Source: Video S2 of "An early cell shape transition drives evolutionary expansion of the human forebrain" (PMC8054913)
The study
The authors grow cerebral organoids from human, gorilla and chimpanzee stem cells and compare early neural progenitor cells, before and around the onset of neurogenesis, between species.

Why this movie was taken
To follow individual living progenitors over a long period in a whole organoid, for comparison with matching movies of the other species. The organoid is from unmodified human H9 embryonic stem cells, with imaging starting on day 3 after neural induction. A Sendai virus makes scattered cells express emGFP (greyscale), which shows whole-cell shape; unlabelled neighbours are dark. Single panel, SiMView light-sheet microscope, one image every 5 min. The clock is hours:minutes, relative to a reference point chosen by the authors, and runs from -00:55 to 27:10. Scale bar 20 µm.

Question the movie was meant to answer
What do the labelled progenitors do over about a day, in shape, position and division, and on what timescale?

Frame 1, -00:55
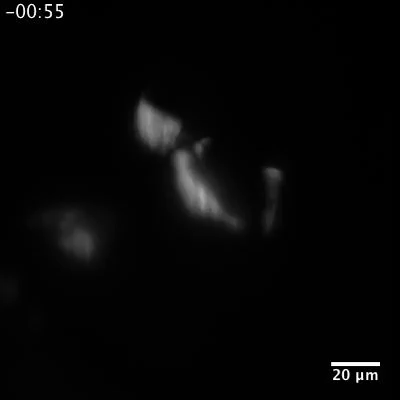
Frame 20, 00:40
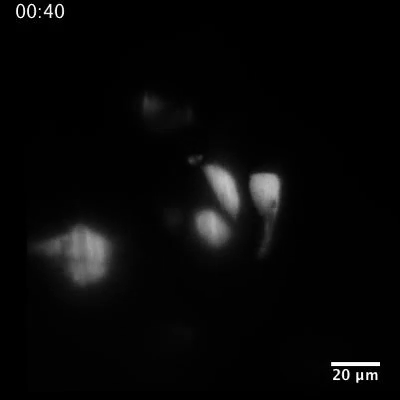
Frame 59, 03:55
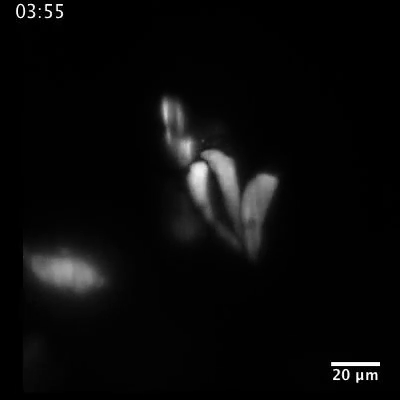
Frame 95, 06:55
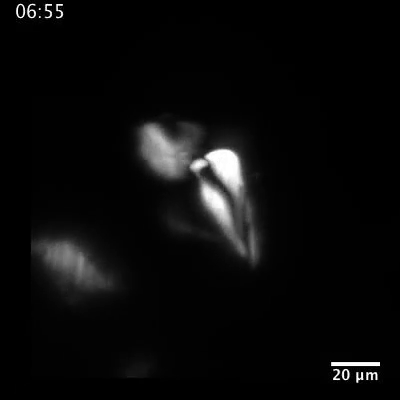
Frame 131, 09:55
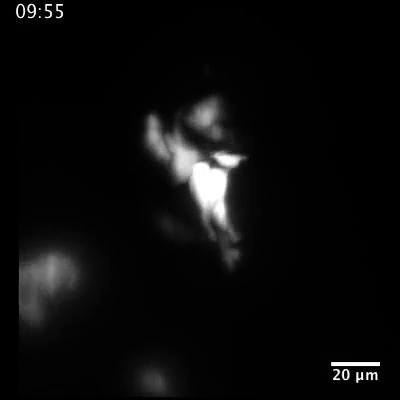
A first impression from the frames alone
Both clear divisions seem to occur well short of the converging tips, not at them. Seen: just before its division (frame 10) the mother's rounded body ends about 15 µm from the neighbour's tip, where the daughters' processes later converge. At frame 20 the lower daughter is still roughly 20 µm from that point. A generation later (frame 309) the outer sister's daughters are centred about 20 µm from the level where the processes meet at frame 320, with the inner sister's body between them and it. Established knowledge: neuroepithelial mitosis normally takes place at the apical surface. Inference: the outer sister may have divided subapically because her sister occupied the apical space, while a thin apical process was kept or quickly regrown. Alternatively, the meeting point may not be the apical surface, or the surface may run obliquely through the imaging volume. Note 16 places this split along the probable apical surface, so the observation challenges that reading and the polarity assumed throughout the notes. Distances are rough estimates from the scale bar on a 2D view.

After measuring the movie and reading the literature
One sister cell divides slightly above the tips
In a young human brain organoid, one of three clearly seen dividing cells split about 7-11 micrometres short of the point where the cells' tips meet, just after its sister had divided there, but two-dimensional images without a surface marker cannot show whether it was truly away from the surface.

The deciding test, distance to a marked apical surface in 3D, cannot be run on these 2D movies. What can be counted: of three clear divisions here, one falls short of its own tip level, not both of the two the reader chose. Across four close-up movies, one of eight does so clearly, one only around anaphase, and six reach their tips.

First division. The mother rounds about 14 µm from the neighbour's tip, as reported, but that gap was 12.6 µm before she rounded. Along her own axis her end stays within about 1 µm. She divides at her own visible end, which the authors mark as apical (Figure 3F). Why her daughters later meet the neighbour's tip is not resolved.

Second generation. The inner sister divides at the tips, which is a positive control for the measure. The outer sister rounds 15-25 min later and splits at frame 303. Against the earlier tip level her lower edge is about 7-10 µm short by steepest edge and 9.5-11 µm by near-saturation edge. At a low threshold the gap disappears. The dim skirt below her equals the one above at frames 301-302, so it is glow there; in other frames it is longer below, fitting the sister beneath or a thin process. The gap is similar on both sides of the display jump at 301-302. A slim process is resolved from frame 315, about one hour after splitting; an earlier ridge is ambiguous.

Reading. Polarity holds: the retracting end is opposite, the inner sister divides at the meeting point, and fixed day-3 cells of this shape narrow to ZO1 lumens (Figure 2A). Whether the outer sister truly lay off the apical surface is about even; a curved surface is the main rival. That her sister blocked the way, or that she kept a process, is untested.

Other movies. One human day-4 cell sits about 9-14 µm high around anaphase, less at a lower threshold, and its lower daughter is near the tips by telophase. Gorilla cells and the other human cell reach their tips.

Source and literature. Figure 3F shows the mother's and inner sister's divisions, not the outer sister's. The nearest paper opened describes subapical divisions with kept apical attachment in zebrafish; apical rounding in human neuroepithelium is known. What remains is one unproven human instance of a known kind.

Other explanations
A) Curved or oblique apical surface, with the outer sister beside rather than above her sister in 3D: about 40%. For: 2D view, narrow convergence, section jump. Against: the later process spans the gap in the same view.
b) Threshold or glow effect: about 10%. For: the gap vanishes at threshold 40. Against: at 301-302 the skirt below equals the skirt above, so the dim signal is glow and not body.
c) Reversed polarity (meeting point basal): below 5%. Against: the fragmenting process is at the other end, the inner sister divides at the meeting point, the authors label that end apical, and Figure 2A shows day-3 GFP cells wide basally and narrowing to a ZO1 lumen.
d) Basal or intermediate progenitor division: below 5%. Against: day 3-4 and apical process afterwards; no marker tested.
The reader's challenge to the polarity is not supported.

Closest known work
Nearest: PMC5356445 (zebrafish non-apical progenitors; passages opened). Defines non-apical as at least one nucleus from the surface; one telencephalic type keeps apical attachment during division. Same: division short of the surface with possible apical attachment. Differs: 3D, marked tissue, other species; our edge gap may not meet its criterion. Left as new: only one possible human day-4 organoid instance beside a just-divided sister.
PMC5290330 (Subramanian 2017; passages opened): human neuroepithelium in tissue and organoids divides at the apical surface after losing the basal process; 36 of 38 cleave perpendicular to it. Matches division 1.
PMC7342018 (fly wing disc; passages opened): density shifts mitoses away from the apical surface, tested by compression.
PMC4309187 (review; passages opened): subapical crowding in cortex.
PMC7892903 (review; passages opened): cites Fujita 2020 for endfoot regeneration in early neuroepithelium; Fujita not opened.

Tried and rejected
Fixed-threshold tracking of daughter tips in frames 26-41 merged neighbours; convergence there is read by eye. Call-22 gaps are unusable where cells merge. The first estimate of division 2 (10-12 µm edge gap, lowest labelled level as reference) was replaced by one against the pre-mitotic tip in cleaner columns, which narrowed it to about 7-11 µm and showed that a low threshold removes it. A thin process under the outer sister during mitosis: not resolved at x about 240 until frame 315; the ridge at x about 224-228 stays ambiguous. Apparent re-growth of apical processes by upper daughters in other movies could not be separated from a changing optical section. Video S1 too coarse.

